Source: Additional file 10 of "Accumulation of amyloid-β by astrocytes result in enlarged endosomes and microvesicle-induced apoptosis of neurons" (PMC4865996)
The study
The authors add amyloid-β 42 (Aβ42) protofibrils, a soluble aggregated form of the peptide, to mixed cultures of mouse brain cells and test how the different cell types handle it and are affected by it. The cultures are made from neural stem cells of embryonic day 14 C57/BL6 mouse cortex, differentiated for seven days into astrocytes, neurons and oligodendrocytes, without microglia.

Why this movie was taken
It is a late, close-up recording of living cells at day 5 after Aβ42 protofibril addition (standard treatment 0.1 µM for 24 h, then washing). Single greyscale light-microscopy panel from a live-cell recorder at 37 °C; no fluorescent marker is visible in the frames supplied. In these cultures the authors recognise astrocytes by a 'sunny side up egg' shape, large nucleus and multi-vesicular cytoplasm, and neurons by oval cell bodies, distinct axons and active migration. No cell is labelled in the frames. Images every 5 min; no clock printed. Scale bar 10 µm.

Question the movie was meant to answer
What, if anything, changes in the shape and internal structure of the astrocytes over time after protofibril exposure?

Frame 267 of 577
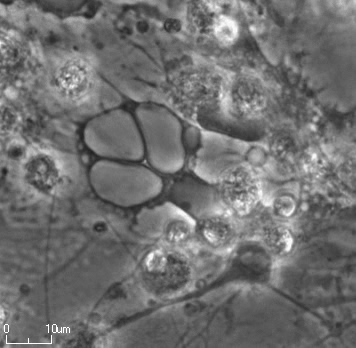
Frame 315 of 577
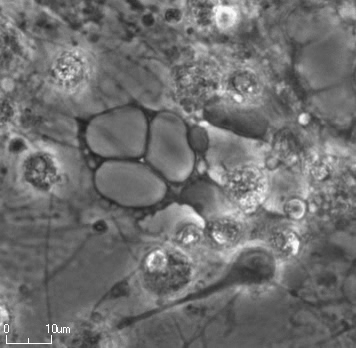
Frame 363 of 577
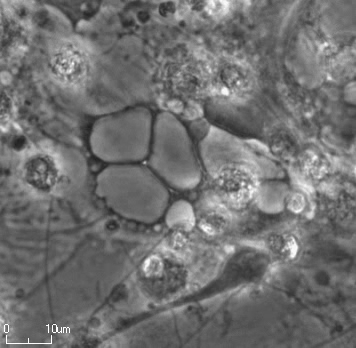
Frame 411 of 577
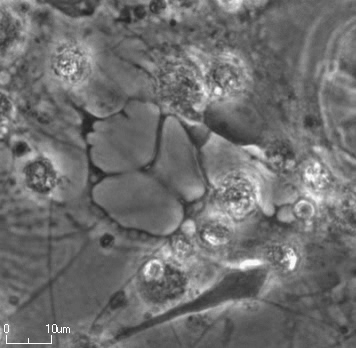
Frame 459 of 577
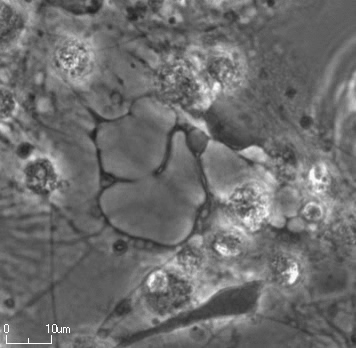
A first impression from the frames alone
Walls between the three compartments seem to open from their shared vertex, after a tiny bright vesicle there disappears. Seen: from about frame 267 to 355 the three compartments meet at one junction holding a tiny bright spot. By frame 387 the spot is no longer distinct and the upper-lower wall is faint near that junction. By 436 the wedge-lower partition is also lost, and the upper stub ends freely near the old junction while the other stub stays attached at the outer rim. Known: in isolated yeast vacuoles, fusion factors concentrate at the contact rim and its vertices. Inference: one vertex event, perhaps fusion of the small vesicle with all three neighbours, could open two walls in sequence. This would explain why they fail within minutes of each other. The 5 min interval hides the first opening.

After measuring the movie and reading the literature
Giant compartments merge; vesicle trigger not shown
In one filmed merger of three giant fluid-filled compartments in a probable astrocyte treated with amyloid, two of the three walls opened between one image and the next, one part-way along and one weakest at the shared meeting point, and the movie cannot show whether a tiny vesicle there set it off.

Astrocytes loaded with Aβ42 protofibrils make huge clear compartments. In this movie three of them press together like soap bubbles and become one. The question was whether their walls open from the shared meeting point after a tiny vesicle there is lost.

The tests that would decide this cannot be run: there is one event, one focal plane, no membrane marker, and no image during the opening. The 577 frames are 25 images, probably about 10 min apart by comparison with the times on Fig. 6b, not the captioned 5 min.

Two of the three walls open in this one event, both between the same two images. That is firm as a loss of contrast. The third wall and the whole field stay sharp, so general focus loss does not explain it. The first reader's order, one wall and then the other, is not resolved.

The two walls give different answers. The upper/lower wall has a gap about 4 µm long with dark wall on both sides in three of three images, and this survives moving the measuring line. That speaks against opening at the vertex itself, although the gap lies towards the junction. The lower/wedge wall is weakest at the junction and strengthens towards the rim, as the first reader's idea predicts. It also widens as it fades, so a tilted wall may contribute.

The bright spot begins as a three-cornered gap between the compartments and brightens as they close in. Its contrast then drops by about 70-85%. I first thought it survived, dimmed, in the free end of the third wall. Against equal-sized windows elsewhere on dark material, that faint object stands out in only one of five images. Whether the spot is lost or dimmed is therefore undecided. Nothing shows that it was a vesicle; a corner of trapped cytoplasm would also look bright in phase contrast.

The paper reports these compartments fusing and marks both openings of this same event with arrowheads. Additional file 11 and Fig. 8 do not show the junction. In yeast, fusion factors gather at the vertices of docked vacuoles and the enclosed wall is cut out. Here stubs stay attached, and a yeast vertex is not a three-way meeting point. The other movies cannot test the point.

Verdict: known fusion, correctly noticed. What is left as new is the geometry of a single event. A vertex event triggered by a vesicle is not supported, but not excluded either. Imaging in depth every few seconds with a membrane dye would settle it.

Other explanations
1. One vertex event, started by a junction vesicle fusing with all three neighbours. For: both walls fail in the same interval as the spot dims; 1 of 2 walls is weakest at the junction end; the spot's survival is not established. Against: the other wall keeps a dark stretch between gap and junction in 3 of 3 images; nothing shows the spot is a vesicle. About 0.12.
2. Opening near the junction without vesicle fusion, then widening. For: the upper/lower gap's steep edge faces the junction and lies within a few µm of it; the lower/wedge wall grades from the junction. Against: the remnant beside the junction. About 0.25; it overlaps the best explanation.
3. Tilt, overlap or local focus change, with walls intact elsewhere in depth. For: the lower/wedge band widens as it fades; outlines change in the same image; a small shift could also dim the spot. Against: the third wall and whole-field sharpness are steady, and free stubs follow. About 0.1 for the whole event; more likely for the faded lower/wedge band alone.
4. Rim (ring) fusion that cuts out the wall, as in yeast. Against: stubs stay attached and no free fragment is seen. About 0.05.

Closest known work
Nearest: PMC4865996 (source, passages read). Same event, reported and arrowed as fusion. Left over: the wall geometry of one event, and the dimming spot.
PMC6299085 (passages read): yeast vacuoles fuse at a vertex ring and the encircled wall is cut out as an internal fragment. Same: fusion of docked compartments. Different: attached stubs here; that vertex is the ring bounding a two-vacuole contact, not a three-way meeting point.
PMC12324414 (preprint, passages read): a lipid, Ypt7 and HOPS are enriched at vertices of docked yeast vacuoles and support fusion. It gives a reason to ask about vertices, but uses isolated yeast vacuoles; no junction vesicle appears in the passages read.
PMC11542918 (passages read): many vacuoles coalesce into one giant vacuole in mammary cells, needing PI(3)P. No statement on where walls open in the passages read.
Not opened, search openings only: PMC11365115 (simulation), PMC2998430 (Leishmania vacuole fusion), PMC10659295 (guard cell vacuoles).

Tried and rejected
My own earlier claim that the spot persists: withdrawn. It passed a narrow control but stood out in only 1 of 5 images against equal-sized windows on other dark places. Some of those windows cover small vesicles, so that control is strict.
Reading frames as time points: rejected, 25 images.
Sequential failure of the walls: not resolved; both changed in the same image.
Whole-field focus loss as the cause: rejected; local tilt is not.
Placing the gap by one hand-drawn path: checked with 60 jittered straight lines per image; held.
Third-wall length as proof of the spot's identity: not used, since its endpoint is the picked spot.
Repeat in Additional files 6 and 9: not resolvable.
Earlier merging in images 0-11: viewed, too crowded to place a first break.

